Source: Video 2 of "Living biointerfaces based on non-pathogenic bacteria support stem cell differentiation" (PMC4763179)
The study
The authors grow biofilms of Lactococcus lactis engineered to display the III7-10 fragment of human fibronectin, fused to GFP, on its cell wall (L. lactis-FN). They use these biofilms as a substrate for human bone-marrow mesenchymal stem cells (hMSCs) and study adhesion, morphology and osteogenic differentiation. The control strain, L. lactis-empty, displays no fibronectin fragment.

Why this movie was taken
It is one of two time-lapse recordings of hMSC behaviour after seeding on the different surfaces. The file does not say which surface this one shows: L. lactis-empty is suggested by the order in the text, but L. lactis-FN is possible. The text mentions 1% serum (FBS) for the L. lactis-empty culture. Single panel, apparently transmitted light (phase-contrast look), with no fluorescent marker evident. No clock, label or scale bar is visible in the frames supplied; frame interval, duration and scale are not stated.

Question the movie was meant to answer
How do hMSCs behave on this surface after seeding, in shape, attachment and movement, and when does any change occur?

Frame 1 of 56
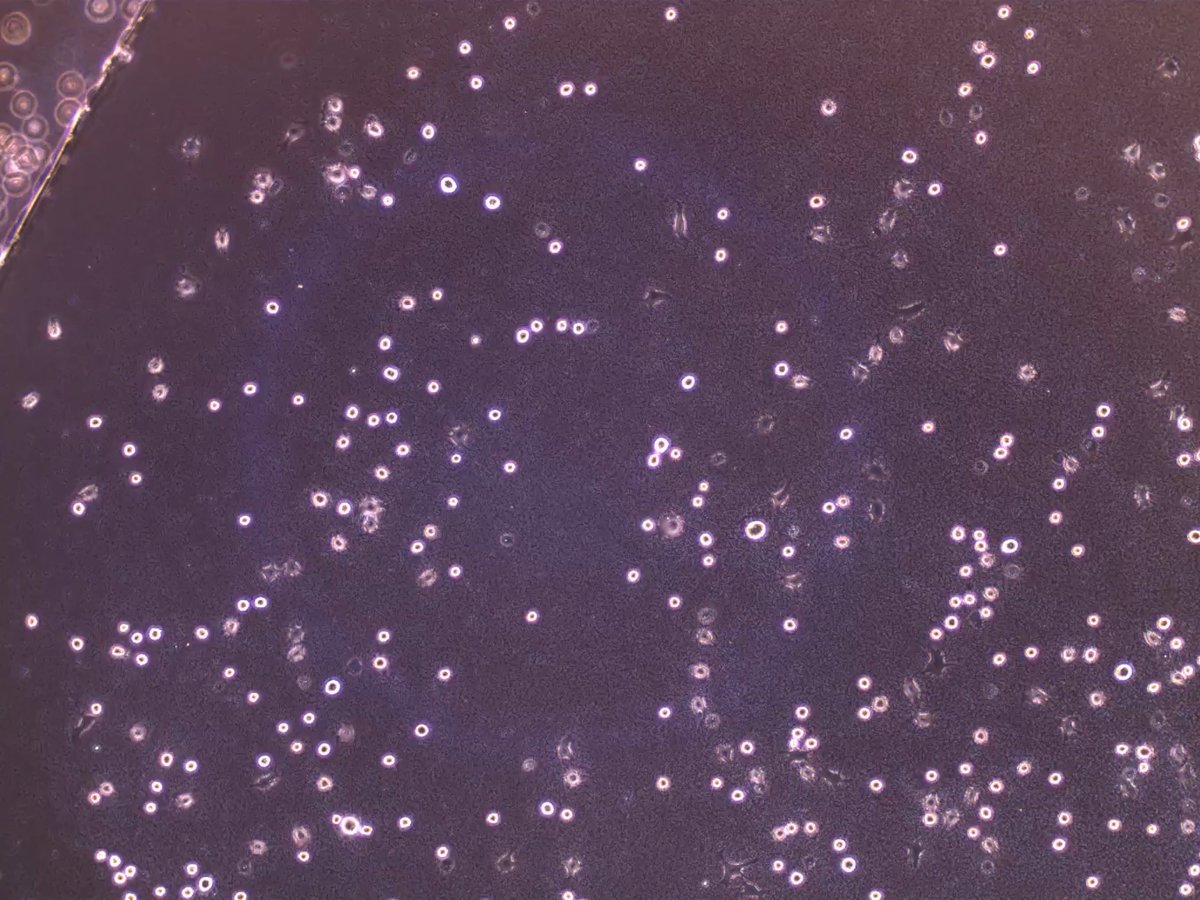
Human mesenchymal stem cells have settled onto a living carpet of L. lactis and are only starting to attach. The bacteria are about a micrometre across, so the fine grain between the cells is probably their biofilm, although single bacteria are not resolved. A suspended stem cell is rounded by its contractile actin cortex. To flatten, it must bind adhesive ligands through integrins, which recruit talin and vinculin and let actin polymerization push the membrane outward. On L. lactis-FN, the III7-10 fragment offers the RGD and synergy sites recognised by integrin α5β1. On L. lactis-empty, cells would depend on serum proteins, scarce at 1% FBS, or on matrix they secrete themselves. The movie therefore tests whether this surface lets integrins engage and hold.

Most cells are still compact spheres, tall enough to refract light into bright rings, so they have made little adhesive contact. A minority are already dim, with ragged or streaked margins, and a few are angular, as expected of cells thinning and starting to spread. Attachment is thus unsynchronised, and some time may have passed since seeding. Early spreading alone does not identify the strain, because other ligands can support it; whether it progresses and lasts will be more informative.

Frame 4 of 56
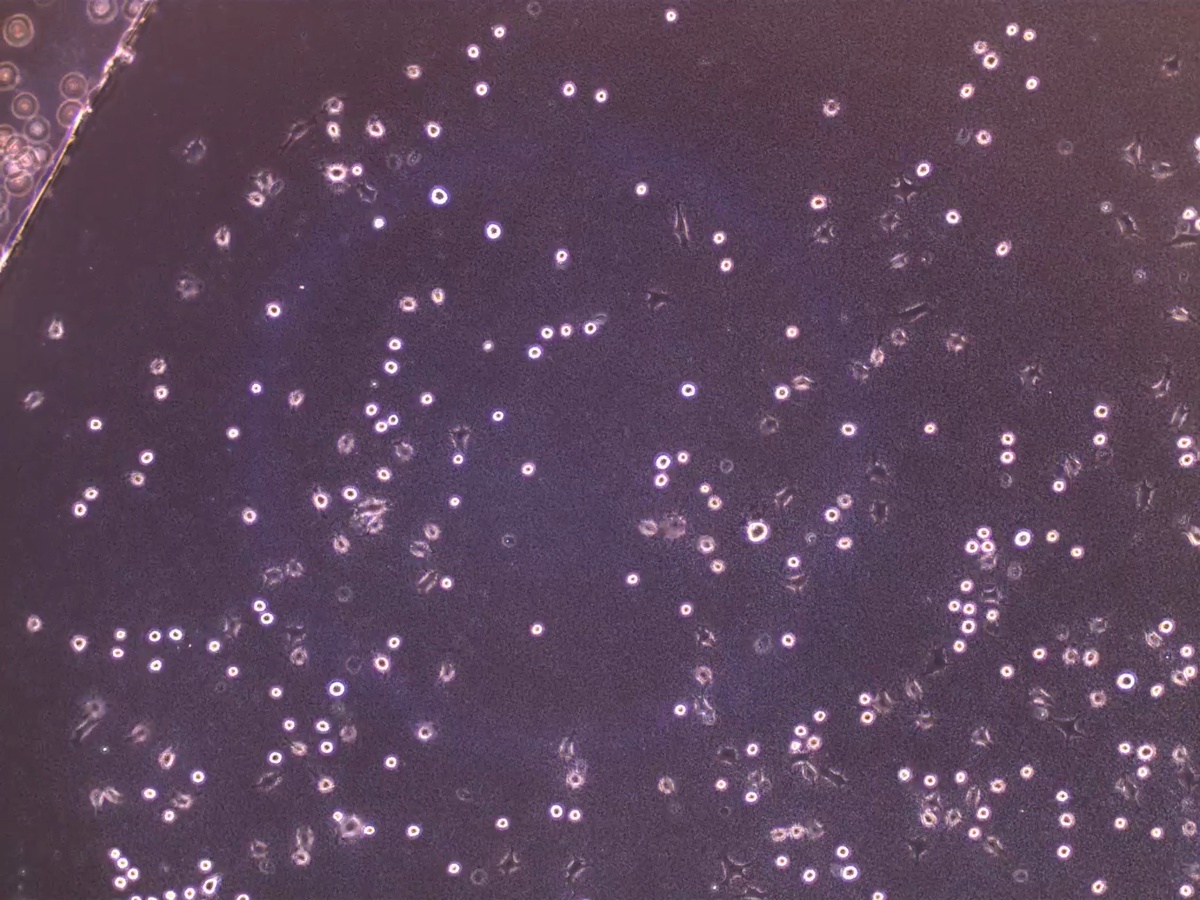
The stem cells are converting first contact into spreading, one cell at a time. Several that were bright spheres, including a few in the loose group right of centre, are now dim with ragged edges, so they have lowered and begun pushing out membrane. Cells already dim have gone further: one near the lower right has drawn its ragged outline into a dark star with several points, and the slender cell above centre has lengthened in place. Actin-driven protrusions are probably being held at their tips by new integrin adhesions, while myosin tension pulls the edges between them inward.

Grip differs too. Many still-round cells have shifted by a cell diameter or more, in differing directions, while flattened ones stay almost put. The round cells are probably nudged by fluid motion rather than crawling, because they lack visible protrusions. Most cells remain round, so the surface permits adhesion, but this does not yet identify the strain.

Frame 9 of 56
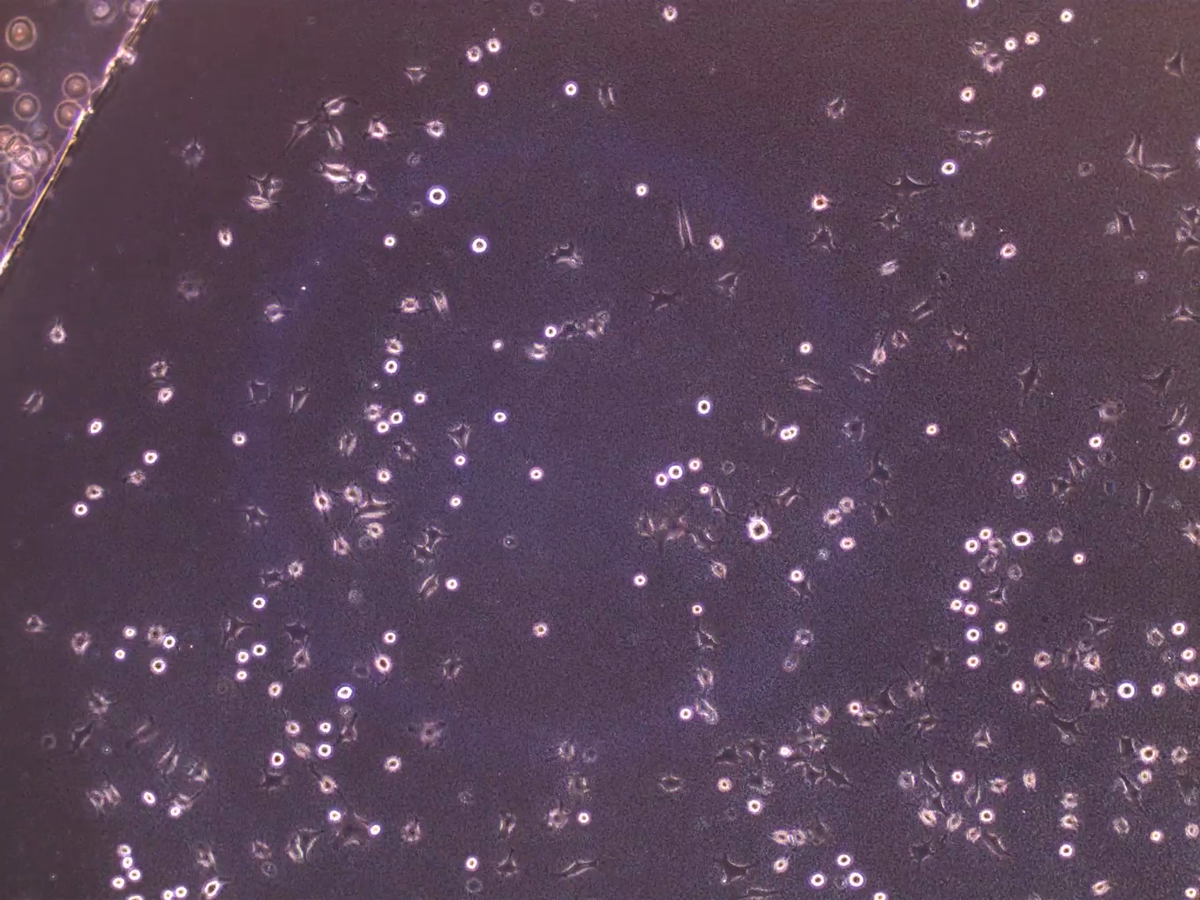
Spreading is now recruiting cells across the whole surface, and early spreaders are taking on mesenchymal shapes. Isolated cells that were bright spheres, such as one above centre, have become dim and ragged with short points, while another near the top is now thin and two-ended. They flatten without touching neighbours, so usable adhesion sites seem to be widespread. Existing spreaders have sharpened: the slender cell above centre is longer and thinner, and several ragged cells toward the right have become stars with tapering arms. Probably adhesions at the arm tips are maturing under myosin pull, while unanchored edges retract between them.

Flattened cells mostly extend in place, with little crawling and no clear return to spheres. Bright round cells fall from about 165 to 112, and those left drift less than before. In the companion recording of the other surface the round count does not fall over the same frames (about 160 throughout). Such broad spreading therefore favours fibronectin display here, although serum or cell-secreted matrix could also support it.

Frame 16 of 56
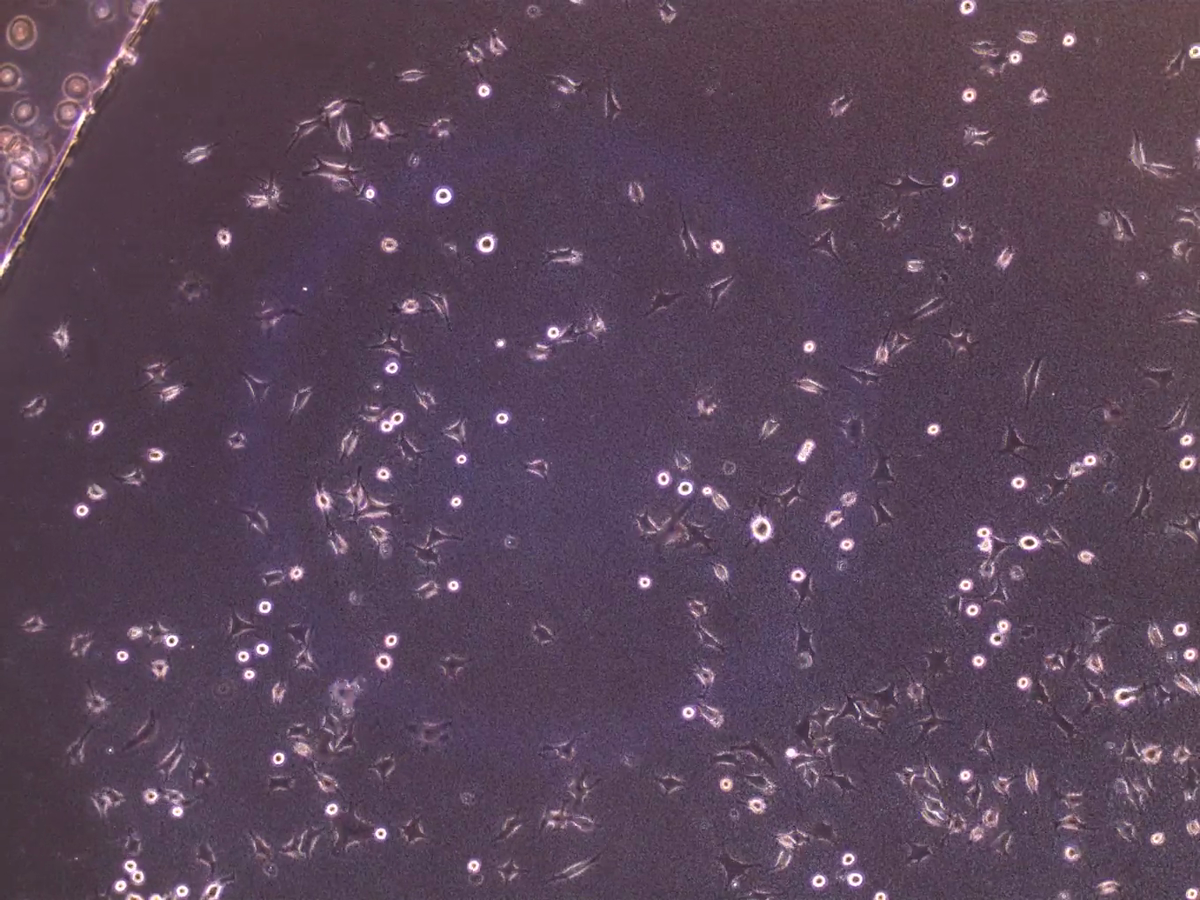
Adhesion has become the prevailing state: flattened stem cells now appear to outnumber spheres, because slower cells keep joining. Isolated round cells near the centre have turned into small pointed cells, and one near the top has stretched into a spindle, all almost in place. Their delay probably reflects differences in surface integrins or in local ligand, since neighbours sit on apparently similar biofilm.

Earlier spreaders are polarising. Several ragged cells have drawn out into spindles or stars with concave edges, as expected when actomyosin tension is borne by a few strong tip adhesions. Toward the lower right, dark cells now reach one another and form short chains; their contacts may be adhesive, but junctions cannot be seen.

A minority, about 76 bright cells, stays round and still shifts slightly, so these cells are late, weakly bound or damaged. One large sphere at lower left has become dim and lumpy, which could be blebbing or irregular spreading. Most spread cells have held so far. The companion recording still has about 155 round cells at this frame and almost no spindles, so the surface here is much the more adhesive of the two, as expected of L. lactis-FN.

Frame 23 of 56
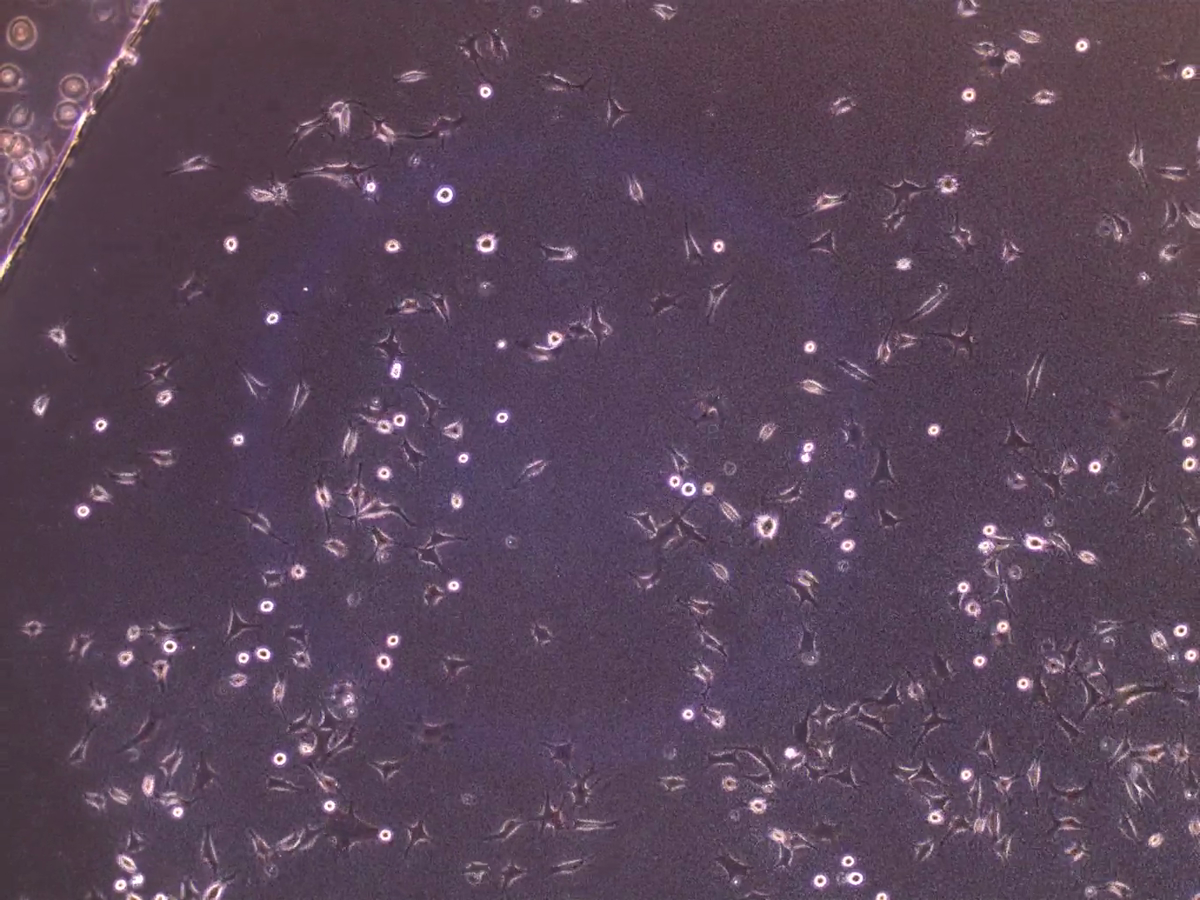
Adhesion is still gaining ground, but it now proves reversible in a few cells. Late spheres continue to flatten where they sit. One toward the right edge lowers quickly into a long spindle, while the sphere beside the upper-right star has grown a spiky fringe, probably its first actin protrusions gripping the surface. Around the lower right and upper left, spread cells overlap or touch more as their arms lengthen.

Against this trend, a flattened, pointed cell left of centre has rounded into a bright sphere, and a ragged cell just below it has done the same. They have either lost their adhesions or rounded up for mitosis, when cells normally dismantle most focal adhesions (PMC9106588) and stiffen their cortex. Right of centre, a bright capsule-shaped body has become two small touching spheres; this could be cytokinesis, though two cells initially pressed together would look similar. Whether the rounded cells divide or respread should separate these readings.

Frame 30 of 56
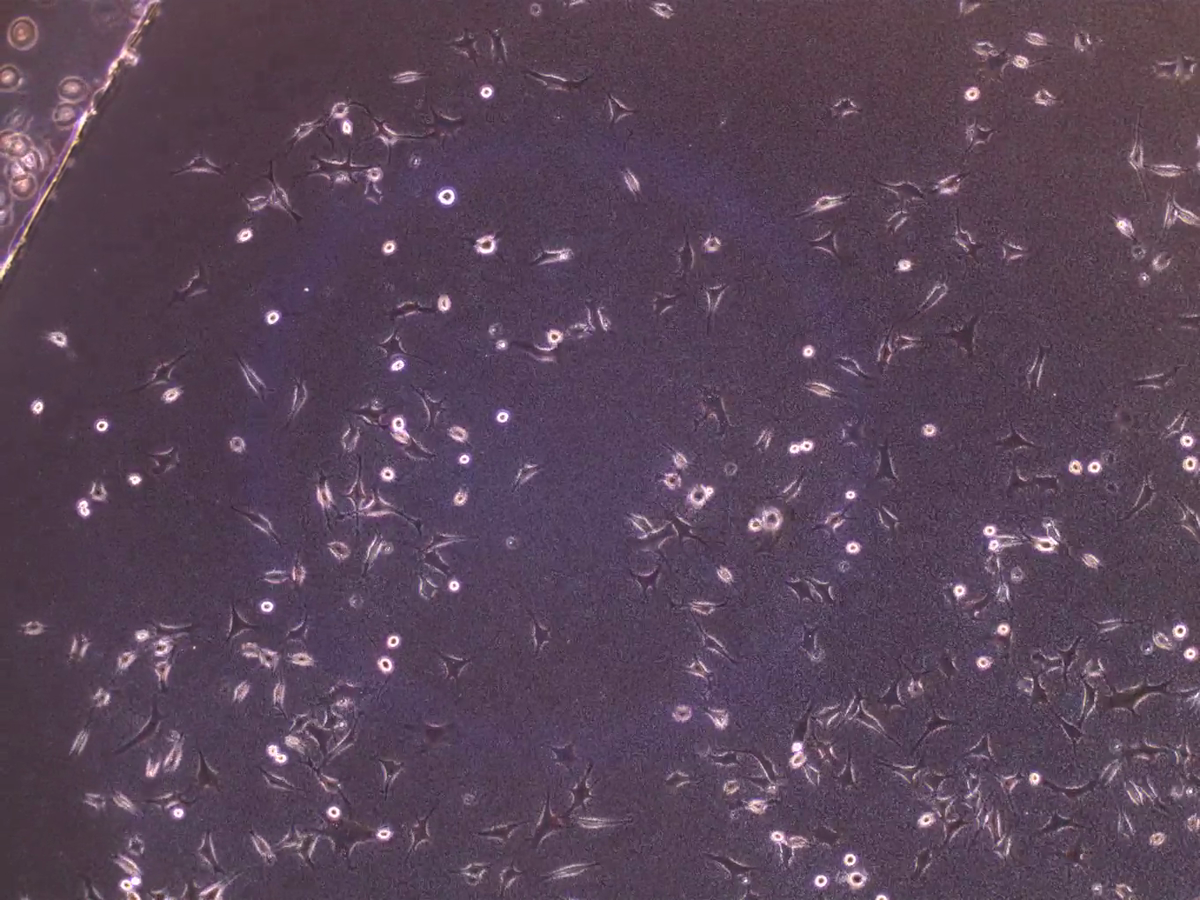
Late cells are still converting to the flattened state, while a minority of anchored cells let go, so adhesion is a dynamic balance with a net gain: bright round cells fall from about 69 to 56. The spiky sphere beside the upper-right star has become a pointed cell, supporting the reading that its fringe was gripping protrusions. Two touching spheres near the centre have gained ragged margins, and a pair at lower left has flattened. Toward the lower right, one cell has thinned into a broad, many-pointed sheet, probably because many adhesions now share its tension.

Rounding recurs: toward the right edge, a ragged cell abruptly becomes a sphere beside an already round one, and two flattened cells at far left have rounded too.

Some stem cells are also probably dividing. At lower left an isolated sphere lengthens into a capsule and then pinches into two smaller touching spheres, and at far left another single sphere becomes a doublet while its flattened neighbour stays in place. No neighbour is used up in either case, so cytokinesis fits better than two cells meeting, although chromosomes cannot be seen. The earlier doublet right of centre has swung around while still joined, which is compatible with loosely attached daughters.

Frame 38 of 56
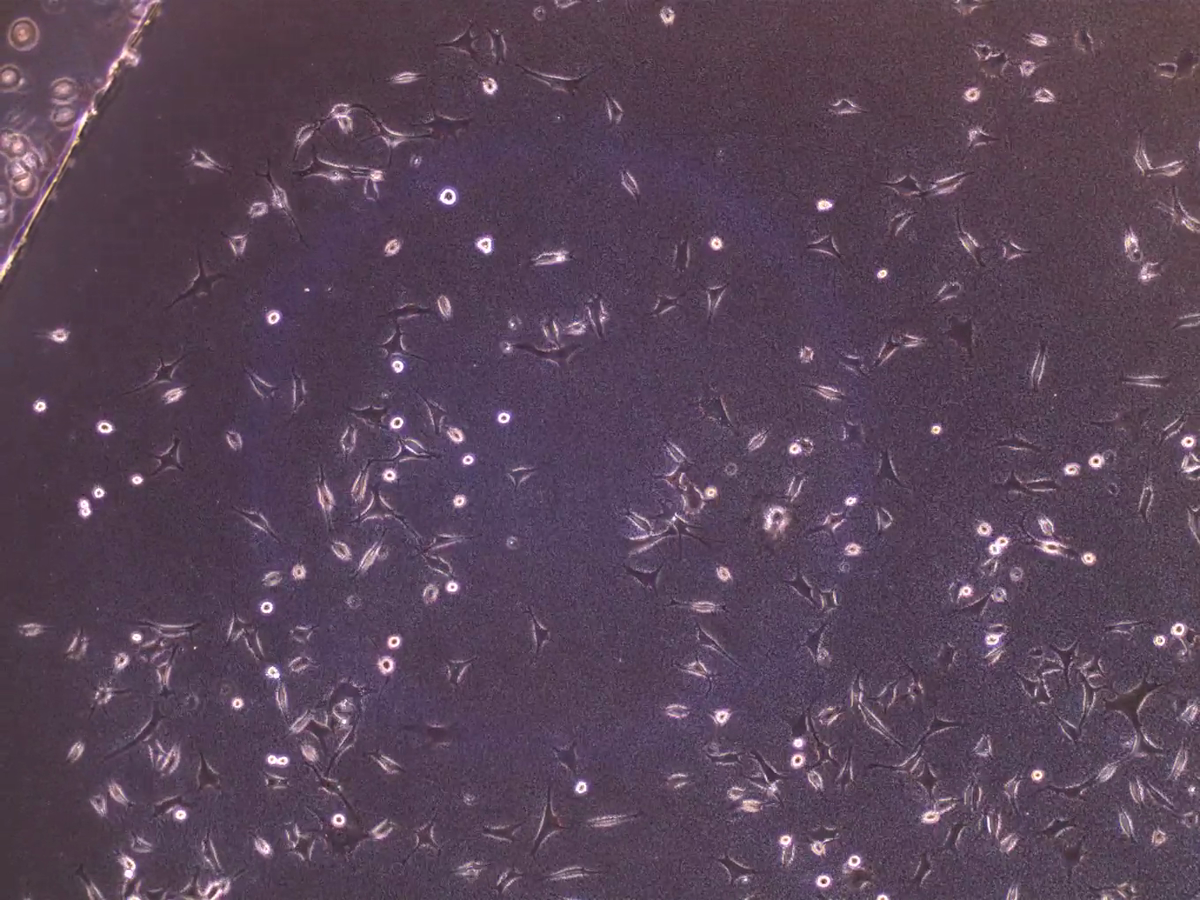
Adhesion now looks closer to a turnover than a clear net gain, with strongly held cells pulling further apart from weakly held ones. The sheet-like cell at lower right has stretched into a large star with long tapering arms, and ragged cells toward the left edge have become dark stars. Upper-left cells have lengthened into an arching chain, probably by adhering to one another as well as to the biofilm.

Meanwhile several anchored cells have rounded, so the number of bright round cells has levelled off at 50 to 60. A spindle at upper right and a pointed cell at bottom centre each shortened abruptly into a compact bright body and stayed that way, although the long star beside the latter held on. Detachment is therefore cell-specific, perhaps because myosin tension exceeds what few adhesions can bear.

These newly rounded cells have not split, so loss of grip explains them better than mitosis. The doublets behave differently: the lower-left pair turns but stays joined and round, as new daughters might, and one member of the doublet right of centre has turned ragged and lower, probably starting to respread.

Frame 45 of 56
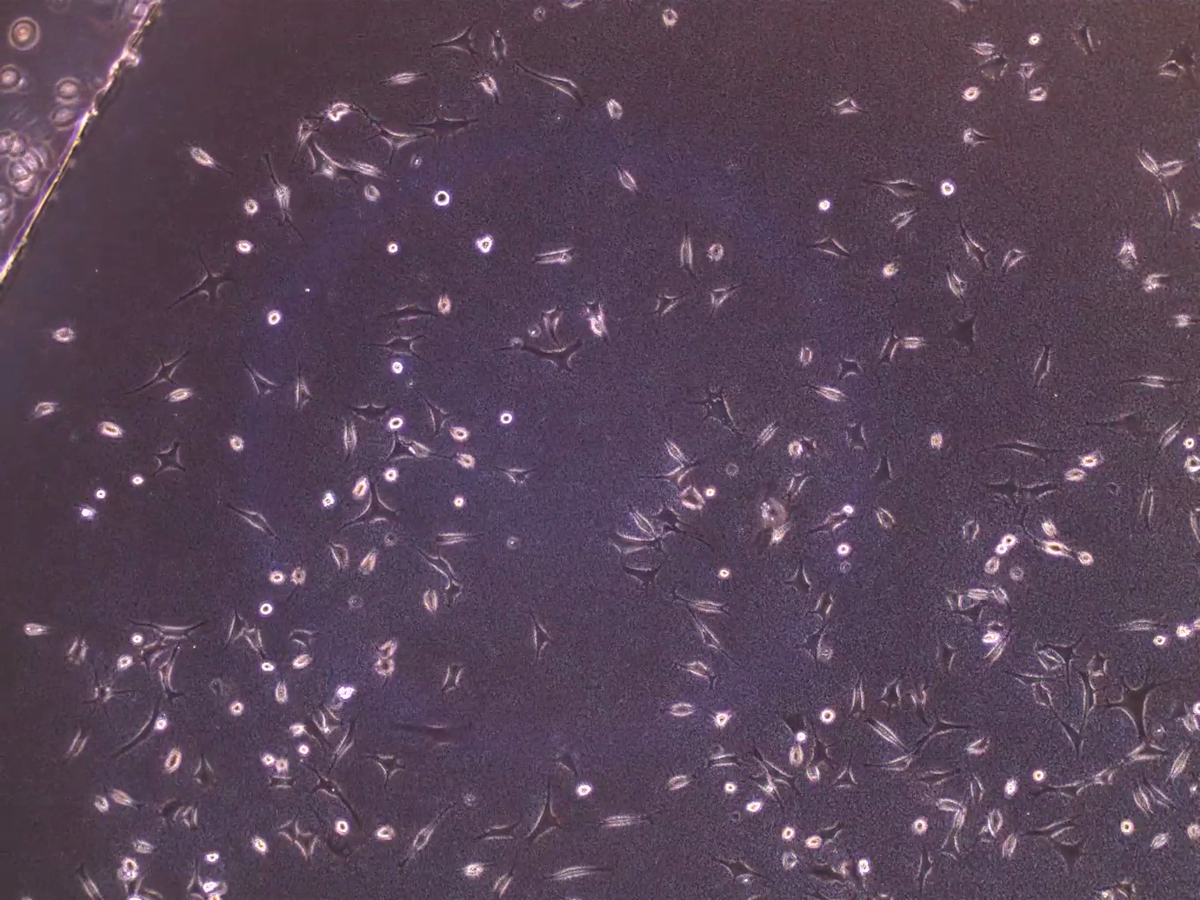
Adhesion is still turning over in both directions, and the failures now include well-spread cells. At lower left, a dark, sheet-like cell collapses between one image and the next, midway through the interval, into a bright, lumpy mass. Left of centre a spindle shortens into a compact body and stays rounded, and the right-hand partner of the upper-right pair becomes a sphere. In other cells partial loss of adhesion sets off cortical contraction that drives further loss and rounding (PMC10165398); here either integrin bonds or the underlying biofilm could have given way first. The lumpy surface could also mean blebbing in a dying cell.

Recruitment continues more gently: two stacked spheres at lower left and several isolated ones at far left and upper right turn ragged or oval, as in early spreading. The large lower-right star and the left-edge stars keep their arms, so some sites bear sustained load.

The bottom-centre cell that rounded earlier remains single, which argues against mitosis for that cell. By contrast, the two halves of the lower-left doublet now grow ragged margins, and the far-left doublet puts out fine protrusions, as daughters do when they regain adhesion after division.

